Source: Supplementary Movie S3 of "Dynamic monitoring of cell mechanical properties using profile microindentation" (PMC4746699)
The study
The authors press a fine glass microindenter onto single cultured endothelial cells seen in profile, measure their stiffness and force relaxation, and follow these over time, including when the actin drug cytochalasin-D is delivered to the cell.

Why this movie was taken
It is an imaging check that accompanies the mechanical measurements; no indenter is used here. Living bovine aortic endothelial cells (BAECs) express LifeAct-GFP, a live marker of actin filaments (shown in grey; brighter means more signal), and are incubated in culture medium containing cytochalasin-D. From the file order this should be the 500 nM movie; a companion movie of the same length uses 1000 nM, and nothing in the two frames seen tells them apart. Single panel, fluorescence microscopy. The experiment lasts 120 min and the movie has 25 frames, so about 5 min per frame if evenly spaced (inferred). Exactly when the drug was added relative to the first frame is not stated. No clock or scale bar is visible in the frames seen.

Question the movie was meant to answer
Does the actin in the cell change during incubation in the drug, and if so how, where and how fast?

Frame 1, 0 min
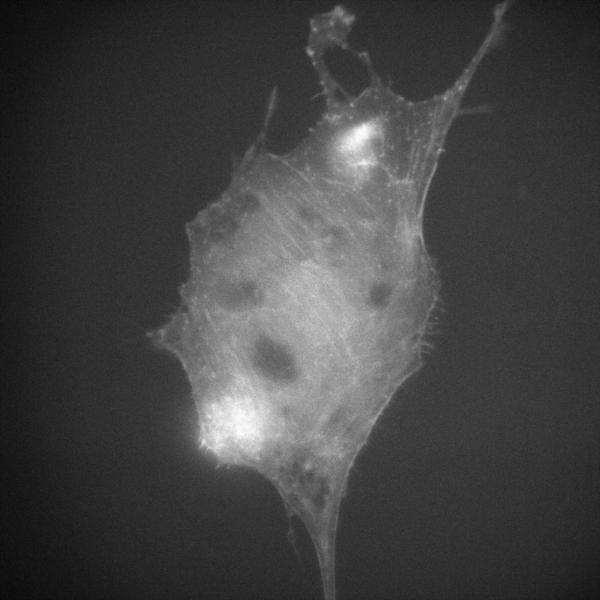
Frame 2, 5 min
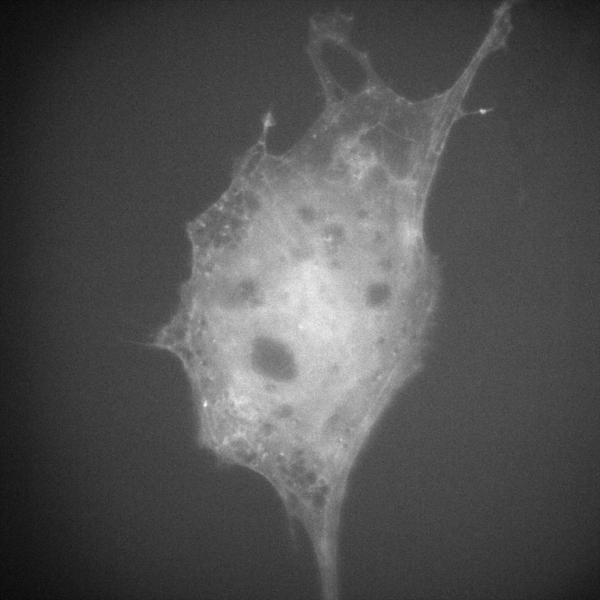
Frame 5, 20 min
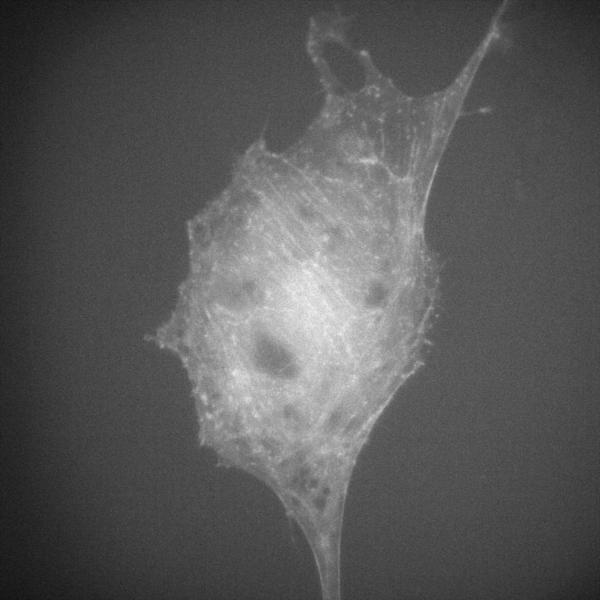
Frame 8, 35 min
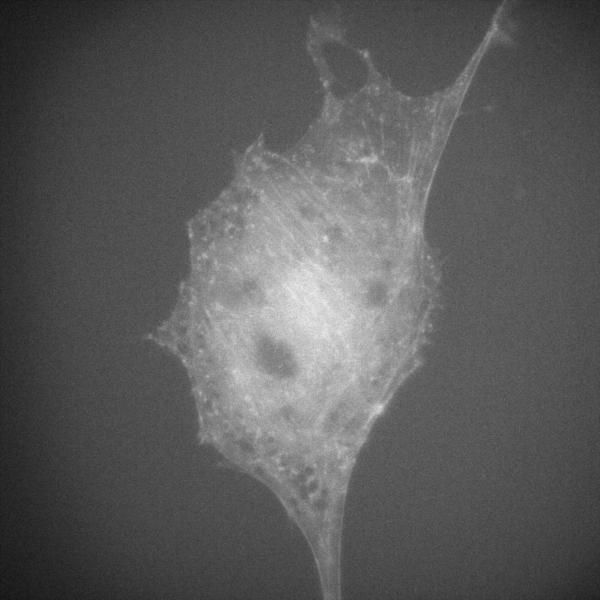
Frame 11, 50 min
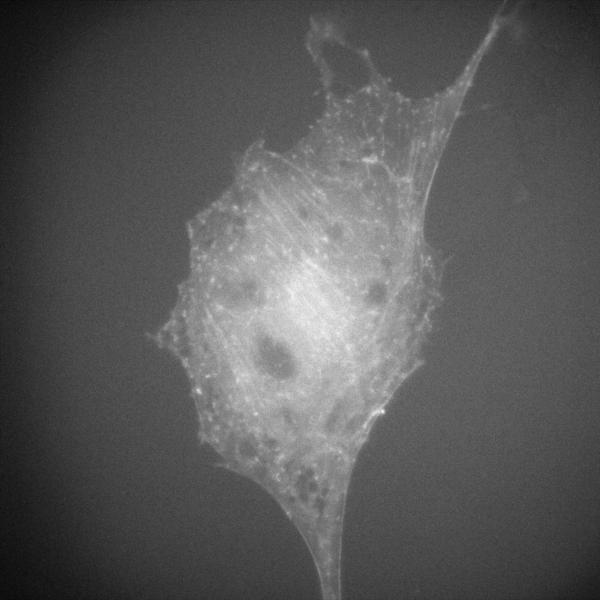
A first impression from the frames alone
One concave edge flattens outward while its cable persists, then draws back when the cable fades: possibly a readout of cortical tension against cable tension. Seen: the lower-left arc is clearly concave at 0 min, creeps outward until nearly straight by about 80-105 min, then retreats at 110-120 min as its LifeAct cable fades along its upper stretch. Established: in simple tension models of adherent cells, the radius of a free edge between two anchors rises with edge line tension and falls with the inward pull of the cortex. Inference: flattening while the cable remains fits a weakened thin cortex with retained cable tension, and retreat fits loss of the cable. This revises my earlier suggestion that the edge cable slackened first, which would predict a deeper arc if cortical pull stayed the same. Caveat: the lower-right and upper concave edges do not flatten as clearly, so the softening would have to be local, or the web may be spreading or its anchors moving.

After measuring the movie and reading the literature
A drugged cell's curved edge straightens, then retreats
In one blood-vessel cell given an actin-disrupting drug, one inward-curved edge slowly straightens over about 100 minutes and then pulls back, just after the actin cable along its middle has faded; the cause is not tested.

What cannot be said comes first. This is one edge of one cell, with no vehicle control and no force, membrane or adhesion data. The other drug-treated cell does not repeat it (0 of 1) and none of six other margins of this cell does.

An adherent cell's free edge between two anchors is often a concave arc lined by an actin cable. The cable pulls along the edge and the sheet behind pulls inward. The first reader proposed that cytochalasin weakened the sheet before the cable.

The movement itself is seen and is well above error. Arc depth falls from 27 px at 20 min to 14 px at 105 min, then returns to 25 px by 120 min.

The advance has two phases. Until about 75 min the upper arc moves out while overall radius stays near 160 px. Between 75 and 105 min the middle and lower arc moves and the radius doubles. An hour of constant radius is not what a steadily rising tension ratio predicts, and the upper stretch shows no measurable cable above its web from 70 min. In the second phase both margins of the process neck shift about 8 px left at one height, as the cable on its other side collapses. At the frame bottom the left margin moves only 2-3 px and the interior spot is nearly fixed, so neck movement is a serious but incomplete rival.

The retreat fits the reader's idea better. The ridge along the middle of the arc is 5-12 grey levels until 100 min, about 2.6 at 105 and 110 min, and absent after that. Retreat starts at 110 min. A knot on the lower edge then moves toward the process. A small residue lies outside the edge near the old upper corner in the last two frames, above all background boxes, but not when the retreat starts. Cable loss and anchor detachment cannot be separated at 5 min per frame. My first draft claimed that cable signal was conserved and swept steadily; raw sums and fixed levels do not support that.

The nearest opened paper shows a peripheral fibre straightening when cut free of the cytoplasm; another models arc radius as line over surface tension. The source paper reports beads and softening only. Its Fig. 8 shows this cell labelled 1000 nM, against 500 nM in the movie caption.

The decisive test is laser cutting of the cable before and after 75 min, with paxillin and membrane labels and vehicle controls. As it stands, this is a local case of known mechanics.

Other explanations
1. Neck or lower-anchor movement (0.35 as main cause of phase two; about 0 for phase one). For: at y=555 both margins shift about 8 px left, f16 to f21 (310/343 to 302/335), as the right-edge cable collapses upward. Against: at the frame bottom the left margin moves only 2-3 px; the process spot moves under 3 px; neck does not move in f5-f16. True lower anchor is out of view.
2. Slow spreading of the thin web, independent of tension (0.2). For: a dim new strip appears behind the edge. Against: no ruffles or filopodia seen on the arc; no membrane marker, so not excluded.
3. Release of a pinning retraction fibre, as a contributor early on (0.5). The fibre near (293,540) in f1-f5 is gone by about f7.
4. For the retreat: detachment at the upper anchor rather than cable loss (0.35; the two can occur together). For: a spot at about (220,465), near the former corner, lies outside the edge, above all 300 background boxes in f24 (10.0 v 7.8) and f25 (12.6 v 9.4). Against: in f23, when retreat starts, it is not above background (7.8 v 8.4).
5. Artefact (0.03): f2-f3 blur and rising background, but other margins are stable.

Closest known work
Nearest: PMC4812326 (opened at passages). A curved peripheral fibre surgically separated from the cytoplasm straightens within seconds, attributed to loss of inward pull from membrane and actin network. Same: less inward pull, straighter fibre. Differs: surgery, seconds, no later retreat.
PMC8391736 (opened at passages): R = line tension / surface tension for concave actin arcs, myosin II knockouts. Same model; no cytochalasin time course in the passages read.
PMC4847871 (opened at passages): cytochalasin B turns stress fibres and cortical actin into patches within 30 min. Same: aggregates; no arc geometry in the passages read.
PMC4352062 (opened at passages): differential tension of actin bundles and contour models.
Bischofs 2008/2009 and Bar-Ziv 1999 are cited in PMC8391736 but were not opened.
Left as new: only the time course, straightening then retreat of one drug-treated edge, in one cell.

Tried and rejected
Uniform tension-ratio model as sole account: incomplete, radius flat for an hour. Rigid shift of the whole cell: rejected. Conserved, steadily sweeping cable: withdrawn after fixed-level and raw-sum tests; only the f23-f25 knot movement stands. Anchor residue from f23: narrowed to f24-f25. The cable-contrast measure of a check was dominated by puncta and not used. Frame 1 (bright patch) and frames 2-3 (blur) were not used as baseline. Ten searches of titles and abstracts found no report of this sequence; that is not proof of absence.

